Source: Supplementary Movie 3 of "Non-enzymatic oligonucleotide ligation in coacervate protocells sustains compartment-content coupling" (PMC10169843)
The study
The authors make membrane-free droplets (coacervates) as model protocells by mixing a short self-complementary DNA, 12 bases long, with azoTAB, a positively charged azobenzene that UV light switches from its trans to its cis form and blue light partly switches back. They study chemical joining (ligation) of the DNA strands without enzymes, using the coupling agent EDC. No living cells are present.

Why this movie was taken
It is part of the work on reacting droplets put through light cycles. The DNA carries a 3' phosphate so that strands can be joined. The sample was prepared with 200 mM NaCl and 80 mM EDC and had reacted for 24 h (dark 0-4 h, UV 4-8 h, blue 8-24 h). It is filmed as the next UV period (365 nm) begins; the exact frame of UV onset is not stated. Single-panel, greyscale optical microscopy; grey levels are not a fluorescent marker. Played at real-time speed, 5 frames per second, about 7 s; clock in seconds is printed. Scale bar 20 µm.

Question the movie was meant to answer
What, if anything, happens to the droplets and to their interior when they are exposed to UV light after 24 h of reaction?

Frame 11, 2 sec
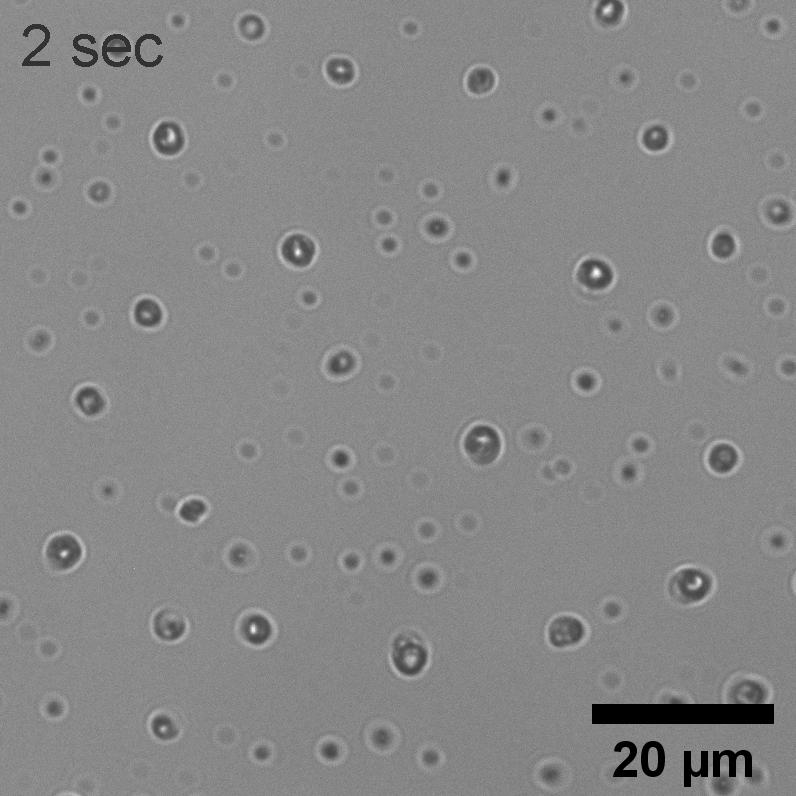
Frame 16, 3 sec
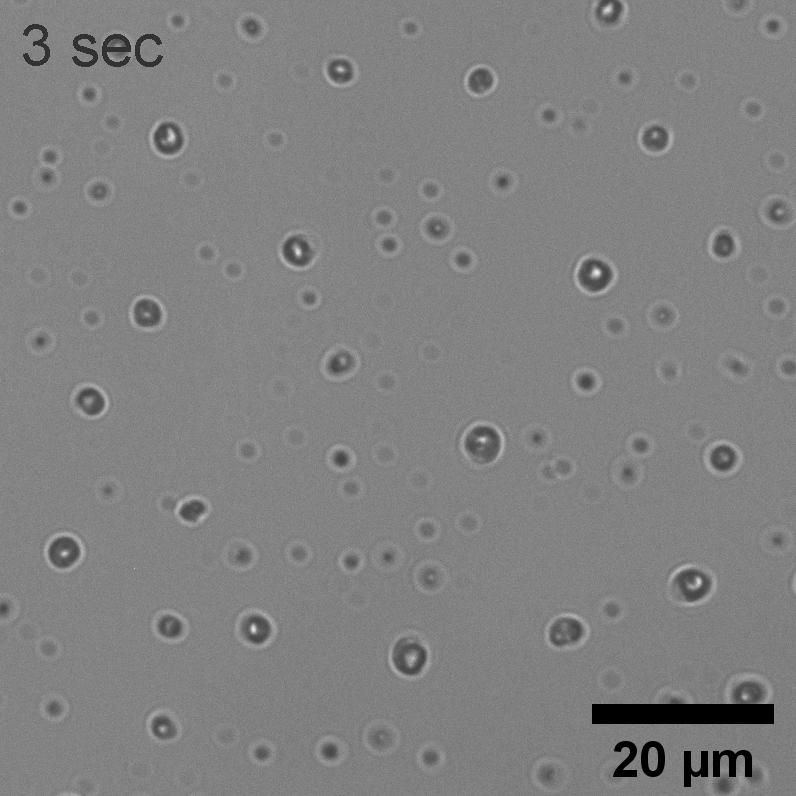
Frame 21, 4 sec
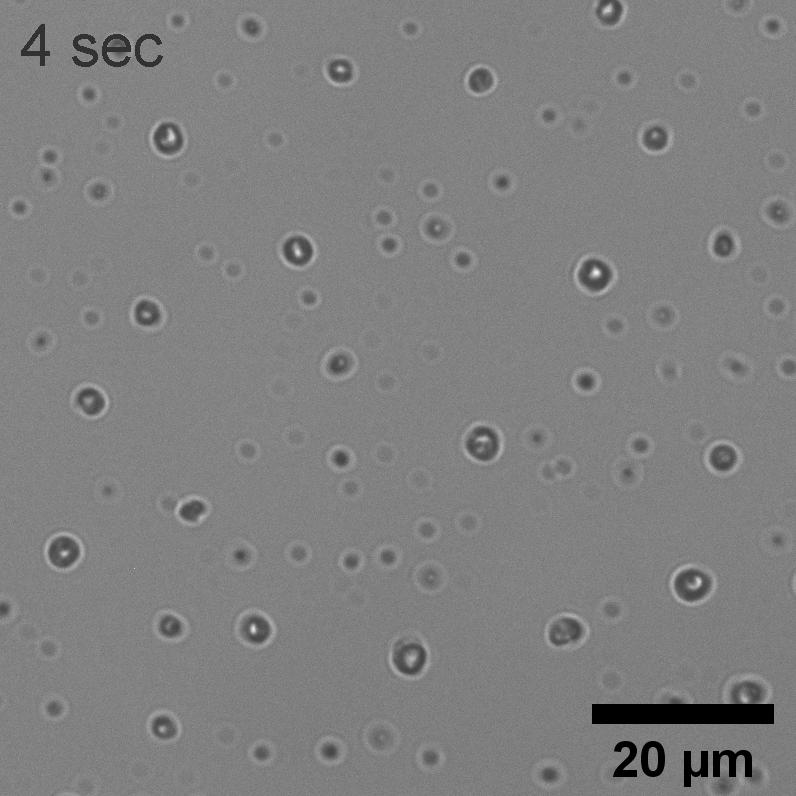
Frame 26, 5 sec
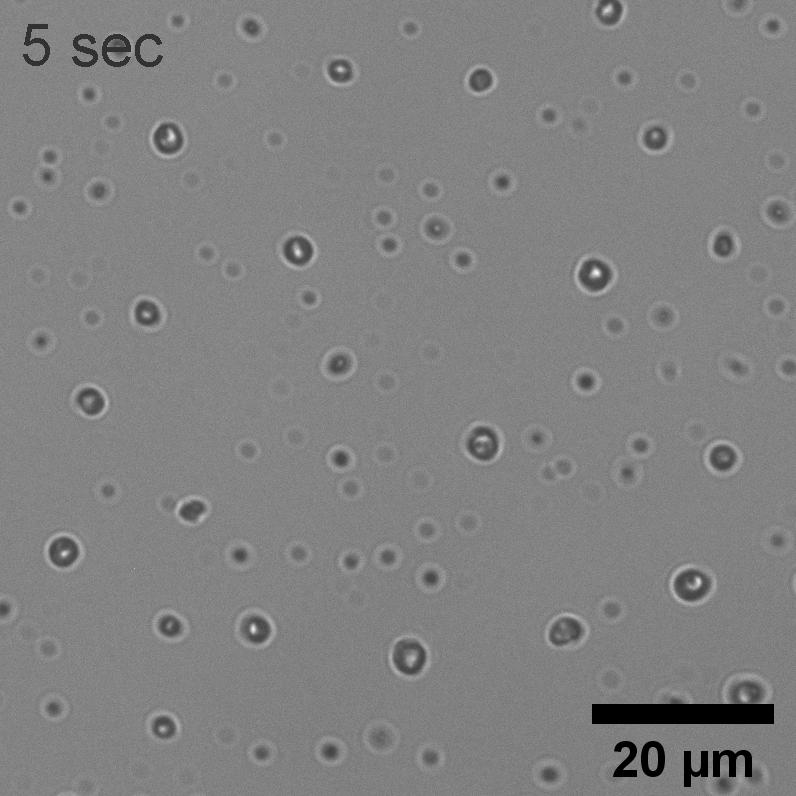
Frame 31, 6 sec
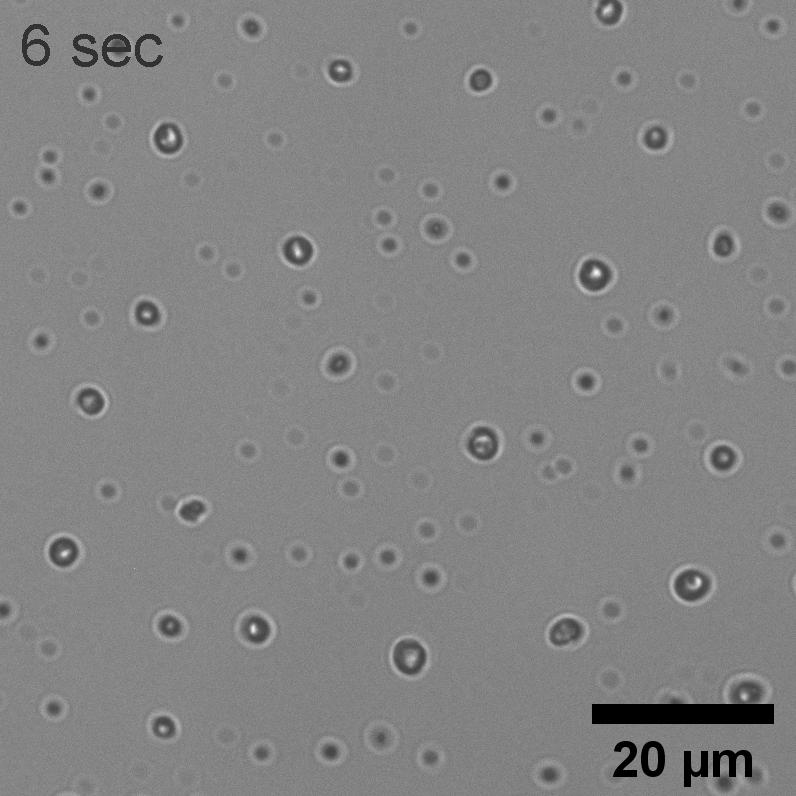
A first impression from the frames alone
One pale droplet switches to dense within a few frames, after a stage with a dark dot inside a pale ring. Seen: the droplet stays pale for about 2 s, shows a darker central point within a pale body, then becomes uniformly dark over roughly frames 22-25 and stays so. A steady, slow composition drift would more simply give a gradual change. Inference: a dense, perhaps liquid-crystalline domain may nucleate in a droplet enriched in ligated DNA and take it over, which would be a UV-induced ordering event rather than mere survival. A closing vacuole gives a similar picture, and the central dot may be diffraction.

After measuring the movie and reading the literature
A few pale droplet remnants snap dense
After UV light strips DNA droplets down to small remnants, 6 of 99 of them abruptly tighten into dark compact droplets within about a second; the cause is untested and need not be UV-driven ordering.

The decisive tests for ordering (crossed polarisers, a focus stack, a lamp record) cannot be run on this movie. Cause and mechanism are therefore untested; the following separates what is seen from what is inferred.

Seen. The reader's droplet, at x=430, y=577, was a plain 5 µm disc before UV. UV dissolves most of it between frames 7 and 9. From frame 14 to 20 a pale body remains with a small bright centre. At frames 21-24 the centre falls from about +2% to -42% contrast and the rms radius from 7.3 to 5.0 px; both hold to the end. Noise is below 0.5% and neighbours show no focus jump.

With one fixed rule, 6 of 99 tracked objects do this, so it is neither unique nor general. Five start by frame 18; the reader's is last. Some of the earliest may be the tail of dissolution. Six of 16 pale or broad remnants compact by frame 36, mostly slowly, and 10 do not.

The whole field also turns at frame 22: background darkens up to frame 21, dips slightly, then brightens steadily and everywhere. Droplet contrast is lowest at frames 18-24 in 77 of 99 objects, and 51 of 62 larger ones then gain over 5%. Movie 1 shows no such recovery. As cis-azoTAB relaxes thermally over about 20 h, I infer that UV was switched off near frame 22; the passages and figures I read do not say so.

The reader's droplet straddles this turn. It starts one frame early, but its integrated contrast rises 24%, unlike the other five (0.78-1.10), which speaks for some re-condensation and against pure rearrangement. Yet no snap starts after the turn, and none of 51 objects in Movie 4, under blue light, snaps by the same rule; those remnants darken gradually. I favour, at about even odds, compaction of a swollen or hollow remnant. A cavity is only marginally preferred by a simple optical model.

UV-induced liquid-crystal ordering is not supported: the droplet had no visible inclusion, and the authors' Fig. 1d and Supplementary Fig. 9 put UV on the side of disorder, for unligated DNA. It is not excluded for longer strands.

The paper gives before/after pairs of survival and regrowth only. Vacuoles in dissolving coacervates are known (PMC9828839). What is new is the brief compaction of a few remnants. Fast polarised imaging with the lamp state recorded would decide.

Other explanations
1. Re-condensation after UV was switched off (about 27%). For: background and most droplets reverse at frames 22-23, when this droplet changes fastest; its contrast rises; recovery is field-wide (+3.8 to +4.8%); thermal relaxation of cis-azoTAB takes about 20 h, so fast recovery needs light. Against: it starts at frame 21, one frame before the dip; 5 of 6 snaps start by frame 18; 0 of 51 objects snap in Movie 4 under blue light. Shutter state is unrecorded.
2. UV-induced liquid-crystal nucleation and takeover (about 10%). For: the 5 earlier snaps begin while the UV effect is still growing, and the dense state starts centrally. Against: no birefringence data; no visible inclusion; Fig. 1d puts LC order at higher trans fraction for unligated DNA, and Supplementary Fig. 9 shows UV turning LC into ISO.
3. LC re-ordering of ligated DNA as trans-azoTAB returns (about 4%): allowed by Fig. 1d, no direct evidence.
4. Optics alone, without real shape change (about 9%). For: centre contrast changes sign with focus and varies with density in the model, and it swings in this droplet at frames 9-13. Against: radius and centre change together and persist, with no neighbour focus shift.

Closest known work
PMC9828839 (opened, passages): nearest in kind. Fuelled coacervates form aqueous vacuoles while dissolving, said to be frequent in dissolution, and a new phase then fills the core. Differs: two polyanions, minutes, no light.
PMC10169843 (source; opened): same sample, UV remnants and blue-light regrowth; does not report the snap or the turn at frame 22.
PMC8179374 (opened, passages): enzyme-driven growth and dissolution; no matching switch in those passages.
PMC4756681, PMC8894376, PMC10870063 (openings only): vacuolarising or hollow condensates.
Left as new: a sub-second to one-second compaction in a few remnants of ligated-DNA/azoTAB droplets.

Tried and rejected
Candidate at (430,632), misread from the sheet: the nearest core's edge and background, no such droplet. Field-wide focus jump: rejected. Repeated frames: rejected. Inflow of trans-azoTAB from outside the lit area: no spatial gradient in recovery. Optical model for hollow v uniform: not decisive. Light reversal as the common trigger of all snaps: rejected, 5 of 6 start by frame 18. Snap as a general response to recovery: rejected, 0 of 51 in Movie 4. (778,212) seemed a repeat by centre contrast but fails the fixed rule.

